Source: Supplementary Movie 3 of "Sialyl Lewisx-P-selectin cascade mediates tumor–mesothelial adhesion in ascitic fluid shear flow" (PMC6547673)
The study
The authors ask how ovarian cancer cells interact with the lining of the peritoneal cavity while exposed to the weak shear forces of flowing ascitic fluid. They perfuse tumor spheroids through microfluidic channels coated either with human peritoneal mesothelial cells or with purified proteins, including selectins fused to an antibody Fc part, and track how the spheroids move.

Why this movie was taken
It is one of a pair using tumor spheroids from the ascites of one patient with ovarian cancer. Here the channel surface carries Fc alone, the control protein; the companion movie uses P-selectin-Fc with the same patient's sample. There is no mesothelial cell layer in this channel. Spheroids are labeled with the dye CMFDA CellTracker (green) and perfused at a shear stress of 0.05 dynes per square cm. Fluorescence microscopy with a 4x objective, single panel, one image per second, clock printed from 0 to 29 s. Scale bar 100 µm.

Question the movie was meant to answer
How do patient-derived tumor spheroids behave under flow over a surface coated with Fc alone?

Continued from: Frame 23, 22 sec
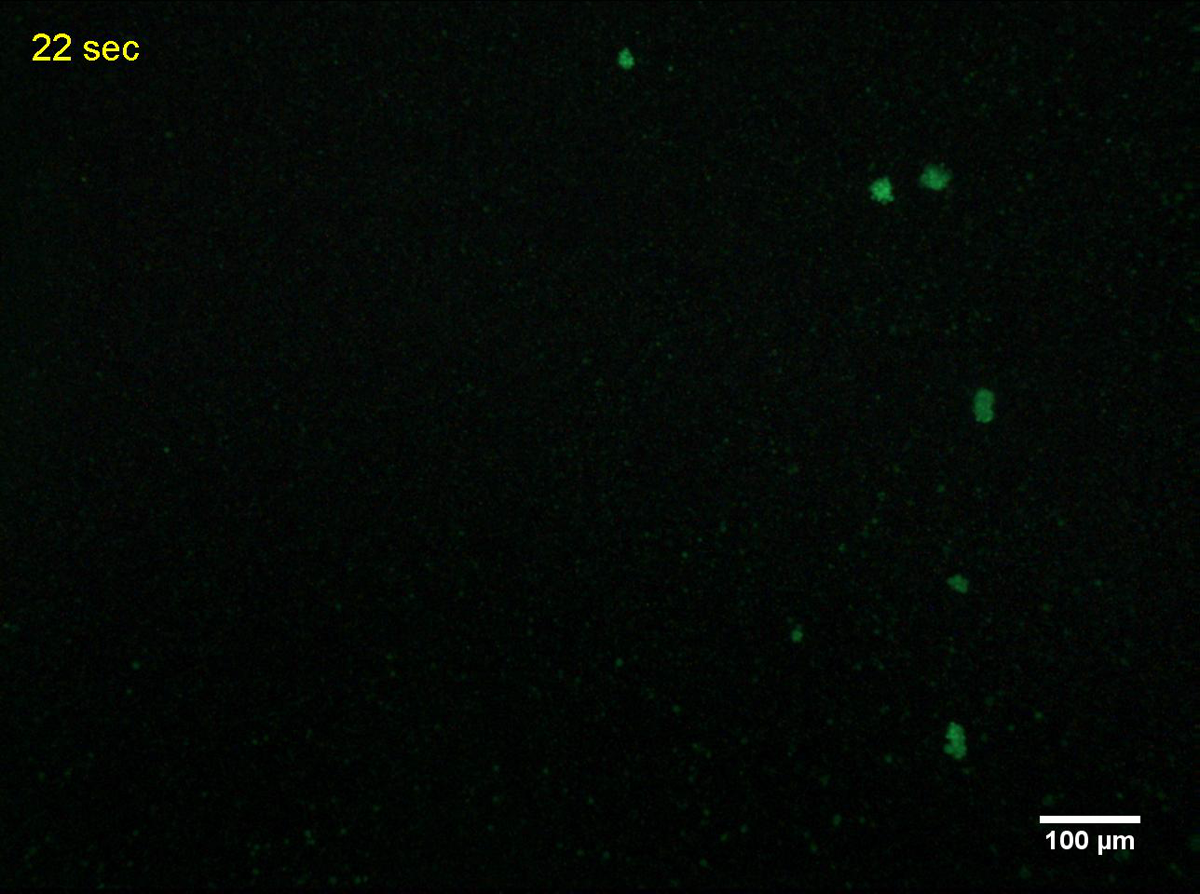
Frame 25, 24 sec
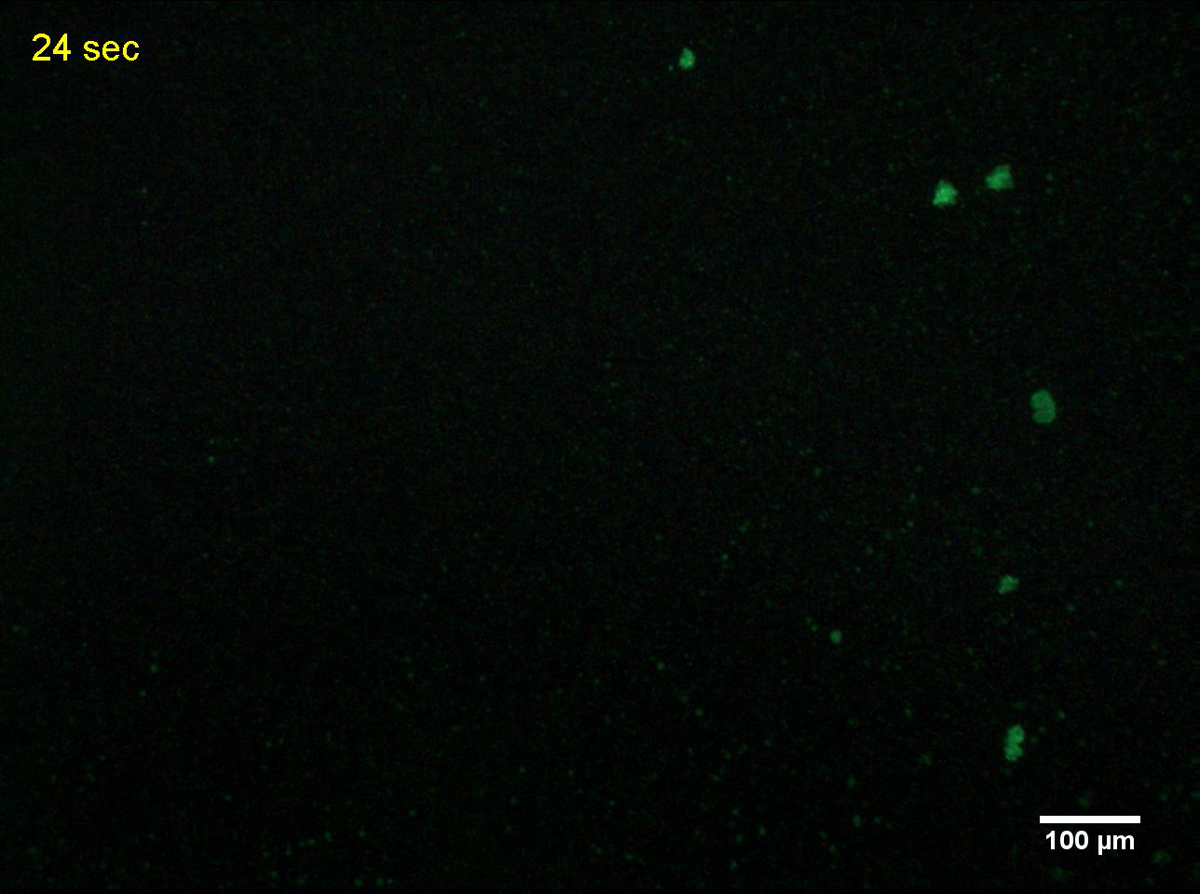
The Fc surface fails to hold even its best candidate for contact among the spheroids. The downstream member of the upper pair creeps only about 9 µm from 22 to 23 s, behind its neighbor's 14, then covers about 55 µm in the next second against the neighbor's 48. Their gap dips to about 48 µm and reopens to about 55. Its broad, dim face stays the same while it creeps and becomes smaller, brighter and tilted only as it speeds up, so the cluster probably tumbled out of slow fluid near the floor. Brief nonspecific contact that broke would look similar, but any such hold lasted only about three seconds and never stopped it fully between frames.

The other six also go from about 8–15 to 31–48 µm/s, and trackable faint specks roughly triple or quadruple their rate. This near-proportional change again suggests a perfusion pulse or uneven frame timing. The smallest body rises with the rest, to about 31 µm/s, so whatever slowed it after 20 s did not hold it. The small speck stuck since 18 s stays fixed through the surge, even as a cluster passes close beside it.

The central cluster widens along the flow from its narrow view into a notched, bean-like face, still turning. All seven remain intact.

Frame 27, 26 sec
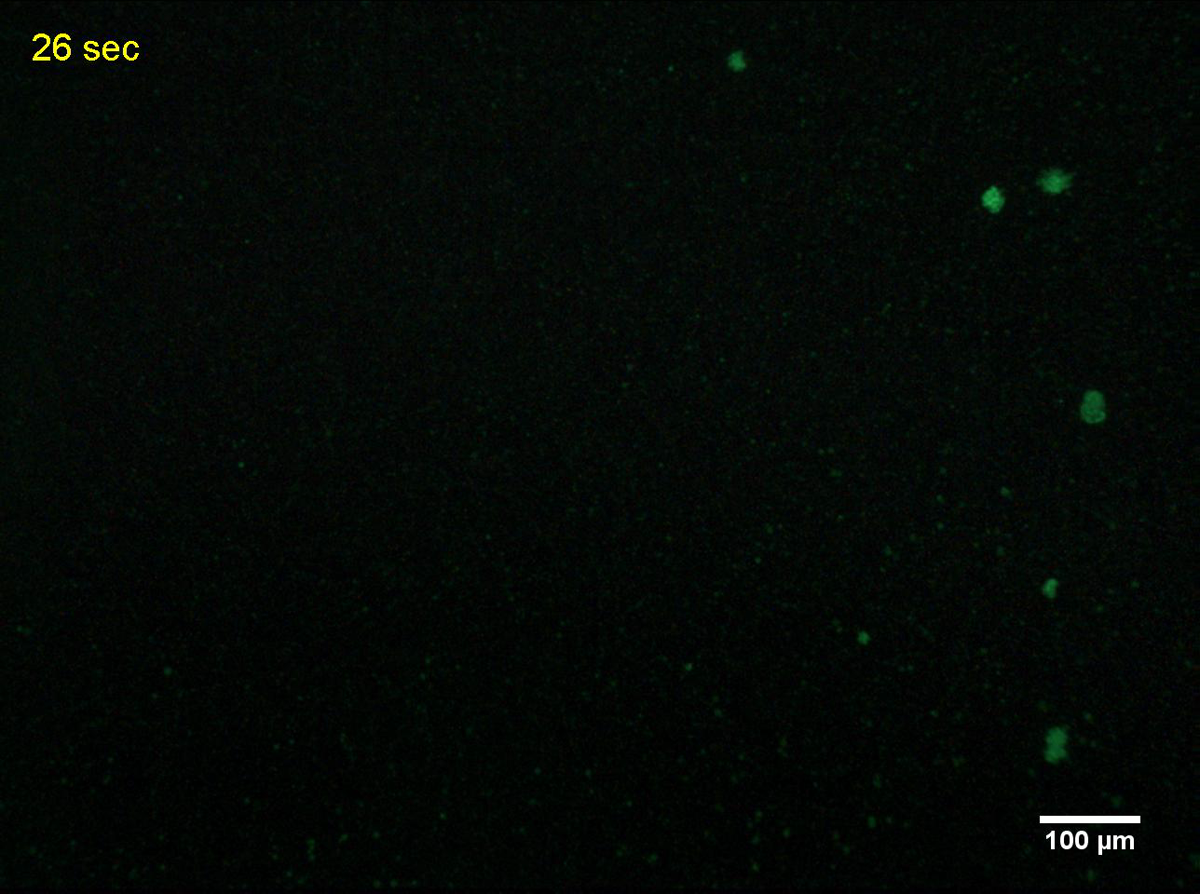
The Fc surface still holds none of the seven spheroids, and the shared surge fades. Most cover about 27–40 µm from 24 to 25 s, then 14–20 µm, while the smallest body drops from about 17 to 10. It keeps a roughly constant fraction of its neighbors' speed, as expected of a small body in slow near-wall fluid, and faint specks slow too, so perfusion or frame timing explains this better than bonds.

The downstream member of the upper pair first outruns its neighbor, at about 40 versus 32 µm/s, then slows slightly more, to about 14 versus 17. Their gap grows to just over 60 µm and then holds, so the near-stop at 22 s left no lasting hold. It turns broad, dim and ragged-edged again, probably a loosely packed face coming around, though defocus could contribute.

The central cluster narrows by 25 s, about 3 s after its last narrow view, and widens by 26 s. This fits the roughly 3 s half turn again. None visibly sheds cells.

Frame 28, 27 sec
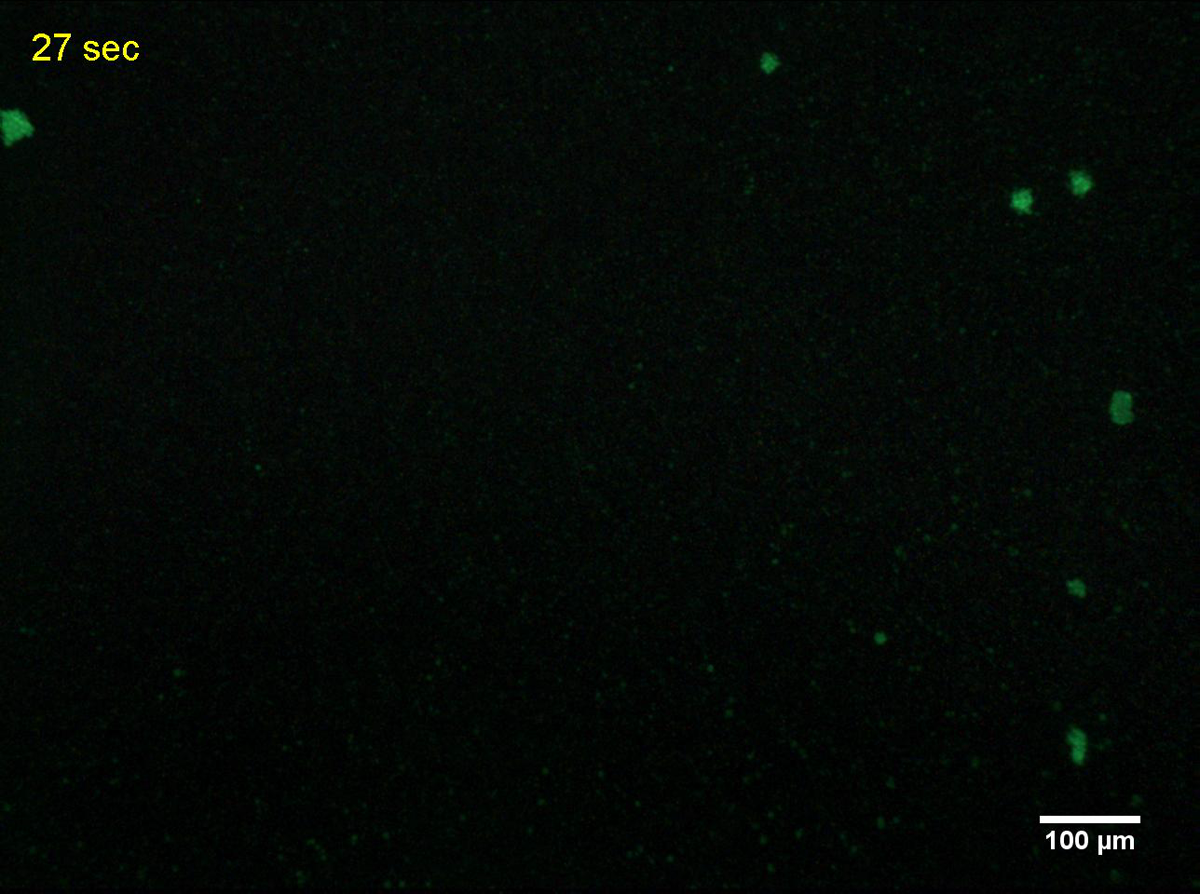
The Fc surface still holds none of the patient's spheroids, and a new lumpy cluster about 35 µm across now enters from upstream. Its front reaches about 33 µm into view within this second, so it arrives at least as fast as any spheroid already there.

The other seven speed up again, most to about 26–32 µm/s and the smallest body from about 10 to 17. Faint specks also cover about 11–23 µm, so perfusion or frame timing again explains the change better than bonds breaking. The lower cluster gains least, at about 21 µm/s, while turning to a narrower view; it may be in slower fluid near the floor, but it does not pause.

The downstream member of the upper pair becomes compact and brighter again, with its gap still near 60 µm, so its ragged look was probably a passing view rather than cells coming loose. The central cluster again shows a notched face, about 3 s after the last, consistent with continued turning.

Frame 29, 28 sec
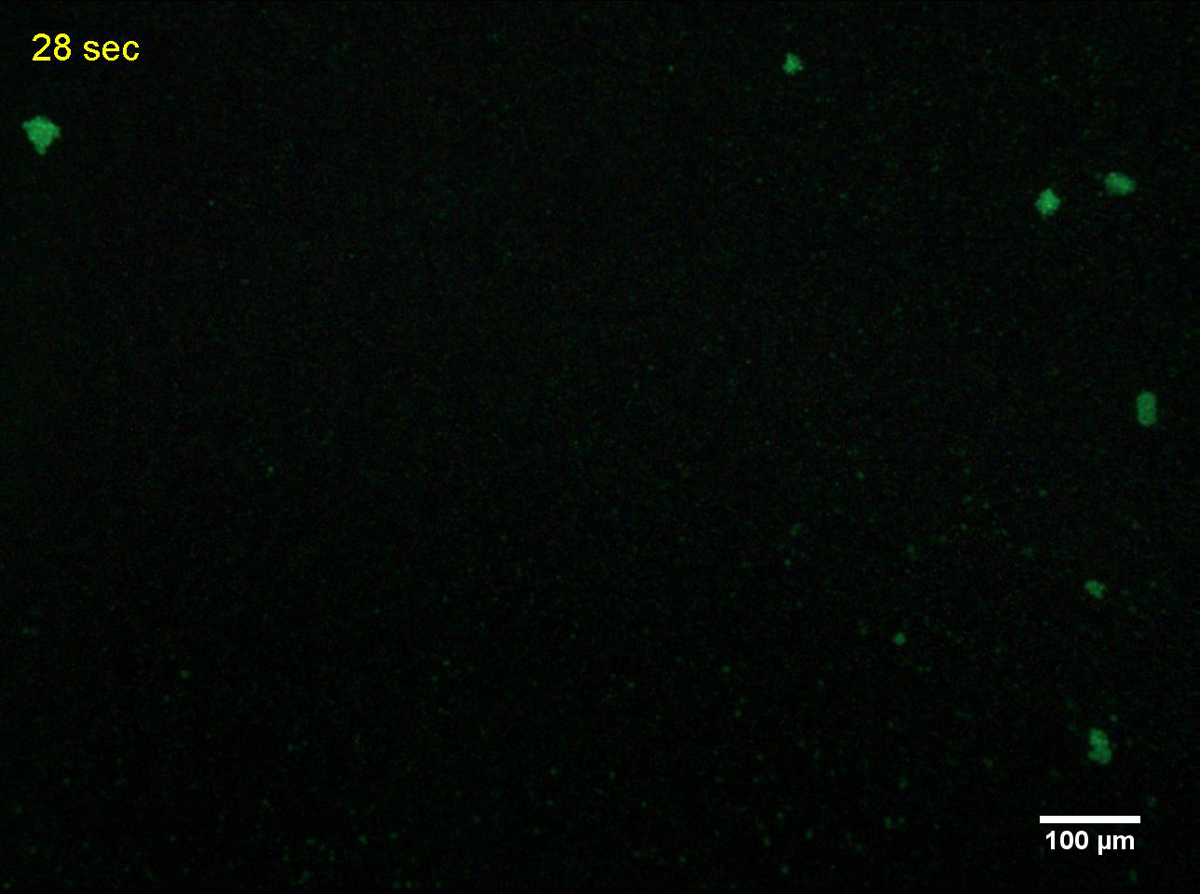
The Fc surface still holds none of the eight spheroids, including the one that has just arrived. The newcomer is now wholly in view as a knobby, kite-shaped cluster about 38 µm across, probably many cells. It advances about 26 µm in this second, matching the central cluster and the upstream member of the upper pair, so even one of the largest, roughest clusters shows no drag from the surface so far.

The downstream member of the pair surges alone again, covering about 39 µm and widening its gap from about 58 to 71 µm. It stretches along the flow, with a dim lobe on its upstream side, which fits tumbling into faster fluid, although release from a weak contact remains possible.

The central cluster narrows to a smooth outline about 3 s after its last narrow view, supporting that half turn. The smallest body, at about 19 µm/s, now matches the central cluster's small neighbor, so my roughly constant fraction of its neighbors' speed holds only loosely.

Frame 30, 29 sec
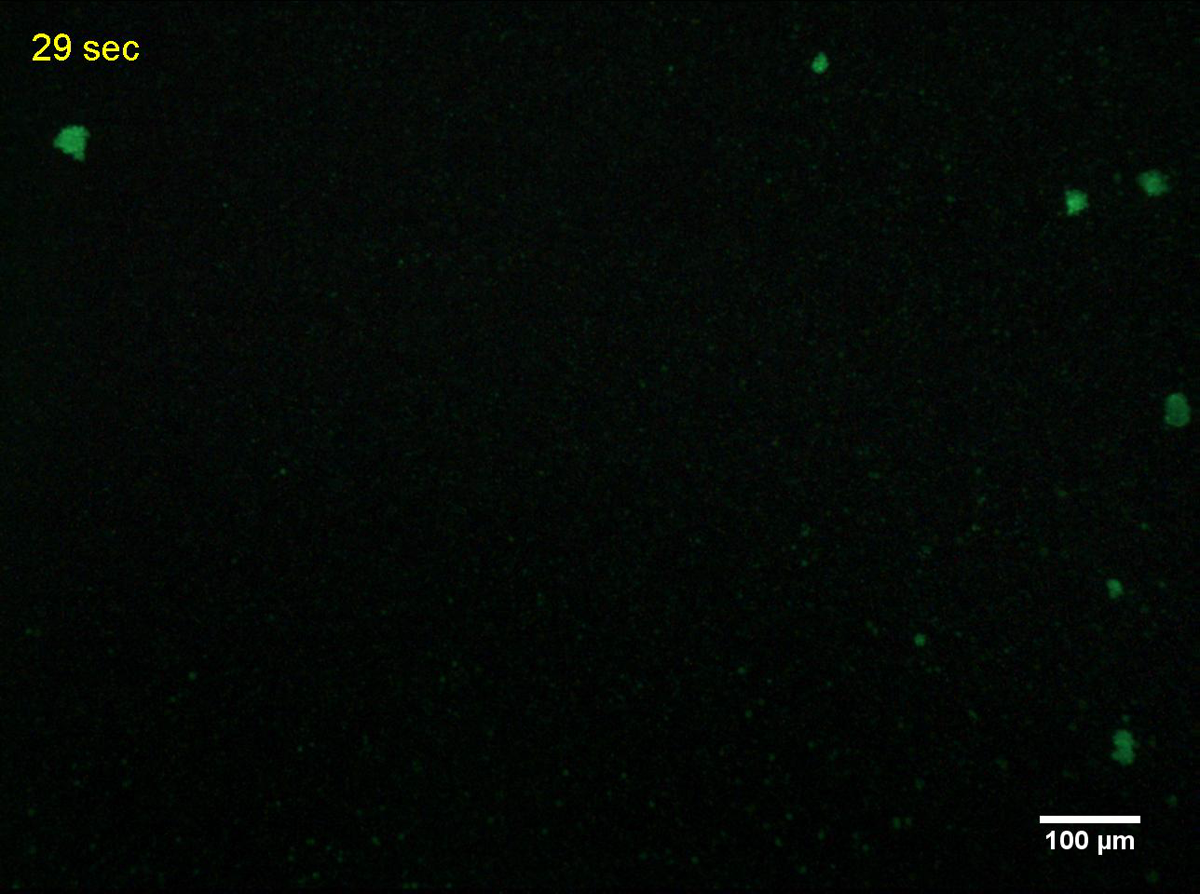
The Fc surface still holds none of the eight spheroids as the record ends. The larger clusters cover about 24–34 µm in this last second. The newcomer keeps pace at roughly 30 µm/s, and its kite-like outline swings until one lobe points upstream, so it turns intact without visible drag. The central cluster widens again after its narrow view, consistent with continued shear-driven turning. The downstream member of the upper pair is still fastest, widening the gap to about 78 µm, so its near-stop at 22 s had no lasting effect.

Across 29 s, all nine spheroids or cells tracked kept moving, and slowdowns were either shared or brief. The surface is not wholly inert: the roughly 7 µm speck that stopped by 18 s is still fixed 11 s later. Fc, nonspecific stickiness and settling could therefore hold a small particle but did not produce sustained capture of a spheroid, though one-second sampling could miss short tethers. Their cell–cell cohesion withstood the shear, with no visible shedding. If P-selectin-Fc slows or rolls this patient's spheroids at matched flow, that would point to the selectin portion rather than Fc, but this movie alone cannot show it.

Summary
Ovarian tumor cells shed into ascites travel as cohesive clusters, and to seed the peritoneum a cluster must form bonds before flow carries it away. This channel offers only Fc, without mesothelium or selectin. Seven spheroids or single cells were in view at 0 s, one more entered by 1 s, and a ninth by 27 s. None arrested; the leader had mostly left by 13 s. The larger clusters averaged about 24–30 µm/s and the smallest body about 17. One much fainter particle, about 7 µm across, did stop: it drifted at about 15–20 µm/s, halted by 18 s and stayed fixed to the end. A few fainter specks also stopped or were fixed from the start.

Speeds often rose and fell together (for example at 5, 18 and 24 s), which suggests uneven perfusion or frame timing. The downstream member of the upper pair also varied on its own, surging by 8 and 15 s and nearly stopping around 22 s before escaping by 24 s. Over 29 s it still averaged the same as its partner. The central cluster alternated narrow and broad views, with narrow ones 2–4 s apart, consistent with shear-driven tumbling. No spheroid visibly broke up.

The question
Over Fc alone, this patient's spheroids kept drifting and tumbling downstream without sustained capture. The movie answers this clearly at its sampling rate. Seven of the bodies can be followed advancing through the 0 or 1, 8, 15, 22 and 29 s frames, and 22–24 s shows the closest approach to a stop, followed by release.

The answer is only partial on weak interaction. One image per second could miss brief tethers, and tumbling near the floor cannot be separated from transient nonspecific contact. The stopped speck shows that the surface can hold something small. Height above the floor was not measured, so some spheroids may never have touched Fc. The movie covers one patient and nine bodies, and by itself it cannot show what P-selectin adds. In the companion P-selectin-Fc movie of the same patient's sample, three moving clusters stop and stay put (by about 4, 5 and 19 s), four bodies sit still throughout, and others drift past at about 15–40 µm/s. That contrast supports a role for the selectin portion, within one pair of recordings.

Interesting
First, the downstream pair member slows and surges alone. Its surges come with changes of outline, but from 19 to 23 s it shows almost the same face while slowing to about 6 µm/s, and it turns again only as it escapes. It may have slid with a lobe in slow near-floor fluid, or made brief contact. I am confident of the speed changes but unsure of the cause. Faster side-view imaging, on Fc and on a passivated surface, could separate these.

Second, the larger clusters travel only about 1.4–1.7 times as fast as the smallest body, although they are roughly two to three times wider. Near-wall drag, different heights or weak surface friction could limit them. Confidence is low to moderate with so few bodies. Spheroids could be compared with size-matched inert beads at measured heights.

Third, lumpy, notched and ragged clusters turn for up to 29 s without visibly shedding cells. Their junctions or matrix probably withstand this shear, leaving them able to arrive as groups. I am fairly confident about cohesion here, less about mechanism. Cadherin blockade, calcium chelation or matrix digestion, with stepped shear, would test it.

